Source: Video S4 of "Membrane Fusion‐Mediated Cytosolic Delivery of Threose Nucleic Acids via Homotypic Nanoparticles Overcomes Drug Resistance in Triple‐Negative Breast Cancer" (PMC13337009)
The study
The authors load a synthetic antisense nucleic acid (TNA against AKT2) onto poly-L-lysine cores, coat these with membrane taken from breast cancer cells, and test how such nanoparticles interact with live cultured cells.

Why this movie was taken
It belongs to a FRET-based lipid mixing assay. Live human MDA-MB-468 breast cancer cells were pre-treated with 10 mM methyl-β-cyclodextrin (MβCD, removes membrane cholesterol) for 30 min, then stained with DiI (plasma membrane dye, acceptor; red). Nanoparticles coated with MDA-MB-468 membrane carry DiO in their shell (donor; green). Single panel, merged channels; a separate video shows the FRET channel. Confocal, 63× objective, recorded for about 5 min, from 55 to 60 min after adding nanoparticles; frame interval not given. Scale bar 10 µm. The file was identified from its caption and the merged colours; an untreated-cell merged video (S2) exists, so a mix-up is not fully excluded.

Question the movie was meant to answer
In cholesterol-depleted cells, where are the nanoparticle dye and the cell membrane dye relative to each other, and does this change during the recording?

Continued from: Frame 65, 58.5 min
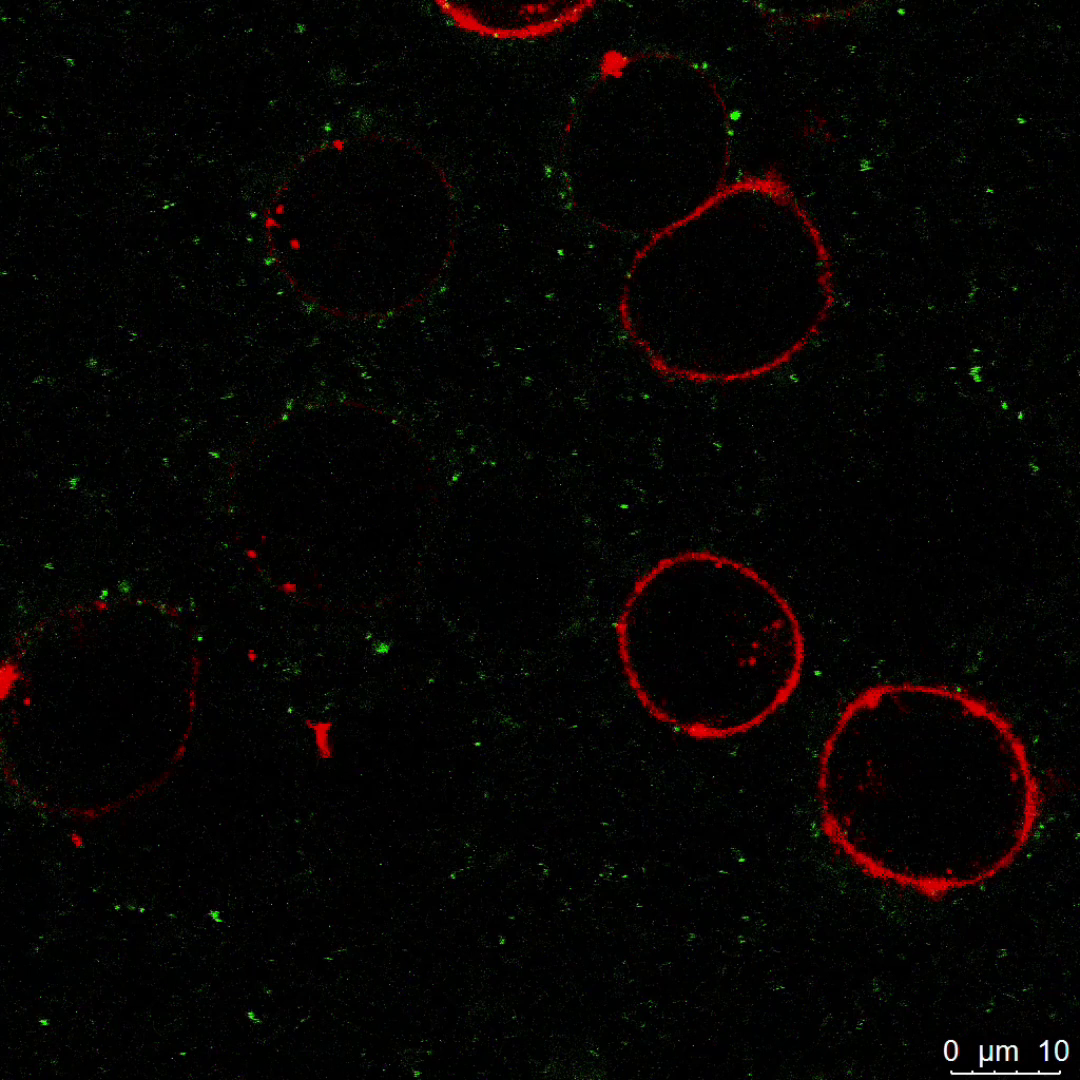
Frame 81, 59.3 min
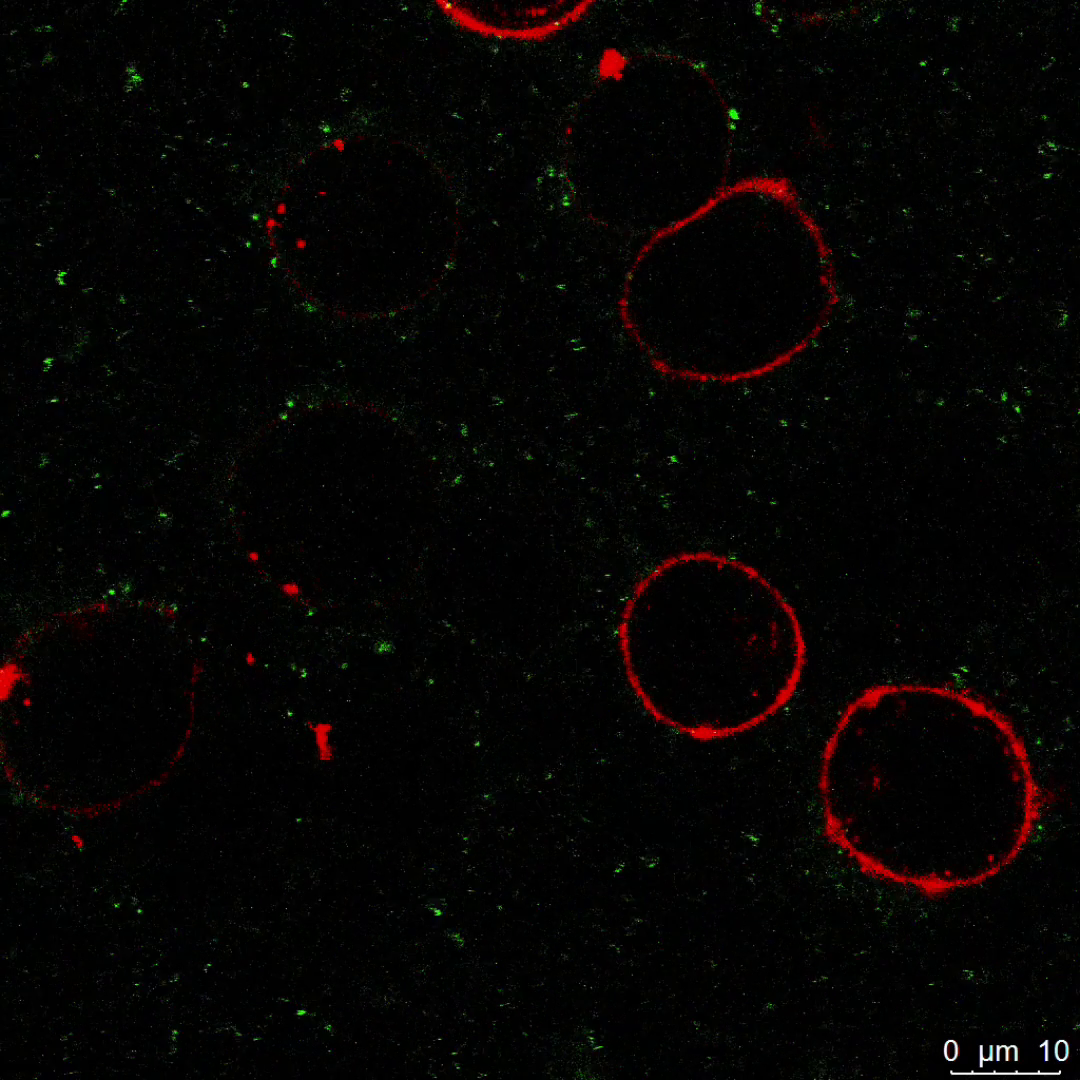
The nanoparticles still fall into a mobile and a held group, and neither visibly mixes with the plasma membrane. In this new exposure most free DiO particles have rearranged, yet the bright one beside the uppermost faintly stained cell and dots along the other faint cells stay within about half a micrometre. They have remained compact through several minutes, which fits docking without fusion, though FRET-dimmed DiO could still hide local mixing.

Holding is not always firm or membrane-based: the row away from stained outlines has lost some of its dots, probably through detachment or defocus. A DiO cluster now lies about 2 µm outside the upper edge of the lowest strongly stained cell, too far from the rim to count as docking.

Inside cells, DiI spots continue to rearrange. One in a faint cell has shifted about half a micrometre, and a smaller spot seen in the same cell at 57.6 min but missing at 58.5 min is visible again, while a cluster in a strongly stained cell has dimmed and dispersed. Endosomes moving through the focal plane, or slight defocus, could explain this. None carries clear DiO, so uptake remains undetected, but without untreated cells beside them this cannot be attributed to cholesterol loss.

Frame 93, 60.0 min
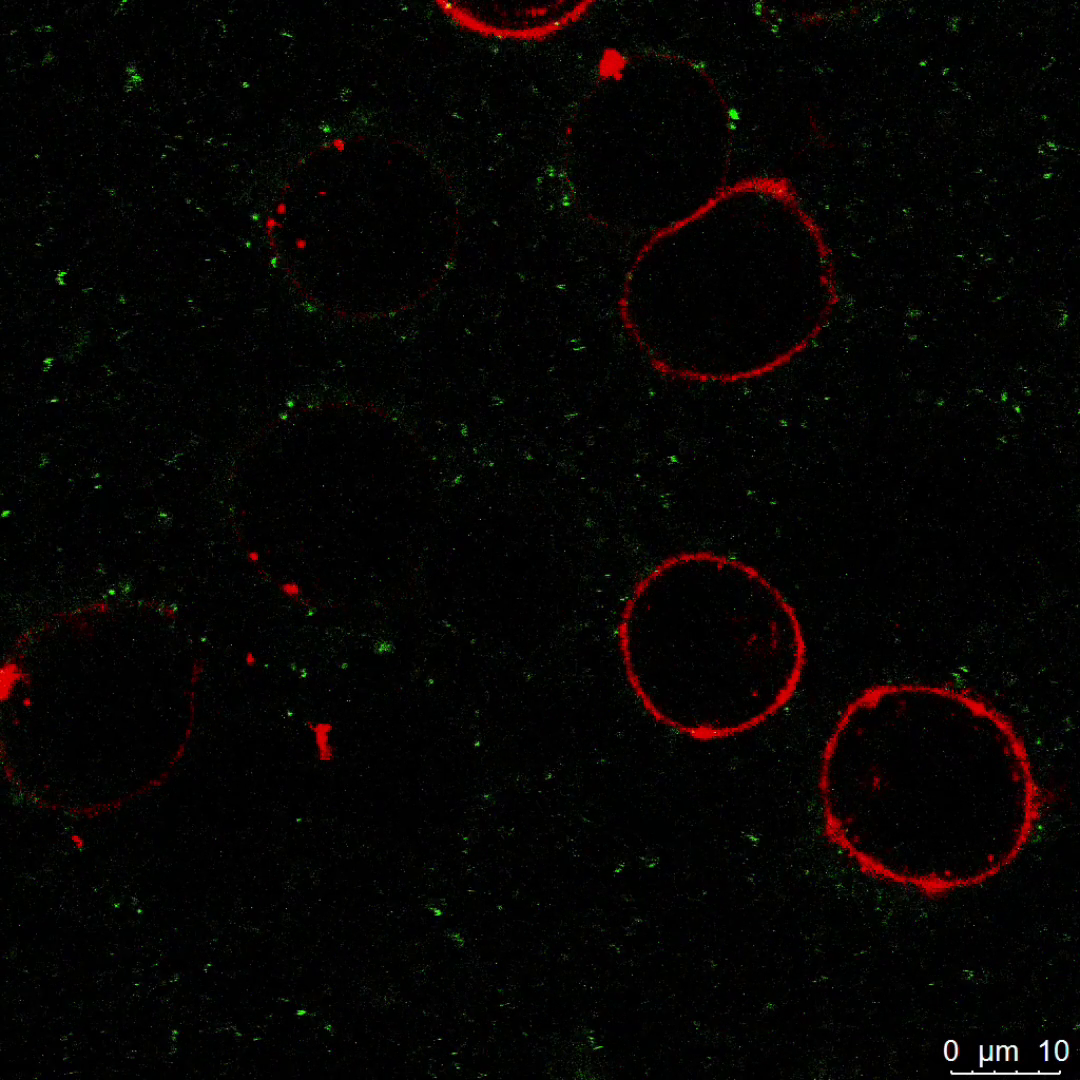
Neither the plasma membranes nor the nanoparticles change detectably over these last 40 seconds. Even free DiO particles and the internal DiI spots keep the same pattern, so this is probably one held exposure and adds no evidence on docking, fusion or uptake.

The movie therefore ends with the two dyes still largely separate: DiI at cell rims and in internal spots, DiO in compact particles in the medium or near cell edges, especially those of faint cells. The weak DiO haze along faint rims is no stronger than at 55 min, so it does not record ongoing lipid transfer, although dye that entered the membrane earlier is not excluded. In fluid membranes, lipid dyes typically diffuse micrometres within seconds, so the dots that stayed compact across exposures have probably not fully fused. A particle that did fuse could dilute its DiO between these sparse exposures and simply vanish, which would look like detachment.

Little visible mixing fits impaired fusion after cholesterol removal, but that needs the untreated cells and the FRET channel for comparison.

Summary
The assay tests whether the DiO-labelled, cell-derived shell of a nanoparticle merges with the DiI-stained plasma membrane of cholesterol-depleted cells. Full fusion should spread DiO along the membrane, whereas whole-particle uptake should put DiO spots inside the cell.

At 55.0 min, DiI outlines rounded cells, strongly or faintly. DiO forms compact particles in the medium and near cell edges, plus a weak haze along some faint rims. The movie holds five exposures, first changing just before 56.7 min. By then the free particles have rearranged and the particle at a strongly stained rim has gone, while a bright one sits beside the uppermost faint cell. It stays there through 57.6, 58.5 and 60.0 min. Between exposures, about half of the dots within 1 µm of a stained edge keep their places, against about one in ten of those more than 5 µm away, so a held population coexists with a mobile one.

DiI spots inside cells also rearrange, consistent with endosome traffic or slight defocus. No DiO dots appear more than 1 µm inside a traced rim, and the weak haze on faint rims does not grow.

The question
In these cells the two dyes stay largely apart, and this does not visibly change. DiO lies in the medium or near cell edges, while DiI marks rims and internal spots. Individual particles move, arrive and leave (compare 55.0, 57.6, 58.5 and 60.0 min). Small overlaps on the rim of the cell at the top of the field, as at 57.6 min, could be resting particles or local mixing.

The companion FRET movie of this field is almost black, with only a few dim specks at the brightest DiI clumps, probably bleed-through. In the untreated movies over the same 55–60 min, DiO builds up along cell rims, DiO spots multiply inside a DiI-poor cell, and FRET spreads along the DiI-stained rim. The contrast fits reduced lipid transfer after MβCD. It also fits reduced uptake, so it does not single out fusion: in pig ST cells, MβCD left virus binding intact but blocked entry (PMC10714841). One field per condition, unknown display settings and possible differences in focus keep the comparison qualitative.

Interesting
1. Some held particles stand off from the DiI rim: up to about 1 µm at the uppermost faint cell, and roughly 1–2 µm at its faint neighbour and the lowest strongly stained cell. Glycocalyx, thin protrusions or poly-L-lysine-mediated sticking to matrix might hold them. Confidence is moderate for the offset and low for the cause. Staining glycans and actin, enzymatic glycan removal and z-stacks would test this.

2. Faint cells keep more DiO dots than strongly stained ones, and two carry a weak DiO haze at the rim, but the lowest strongly stained cell also holds several dots. Surface composition, cholesterol loss or viability may differ, or dense DiI may mask or quench DiO. Confidence is low, with few cells. Swapping the dyes, acceptor photobleaching, filipin staining and a viability dye would separate these.

3. Internal DiI spots rearrange between exposures without clear DiO. Some membrane traffic may continue after MβCD while bypassing nanoparticles, or the spots may predate particle addition. Confidence is moderate for movement, low for traffic. Fast z-stacks with endosome markers and a fluid-phase tracer would test this.

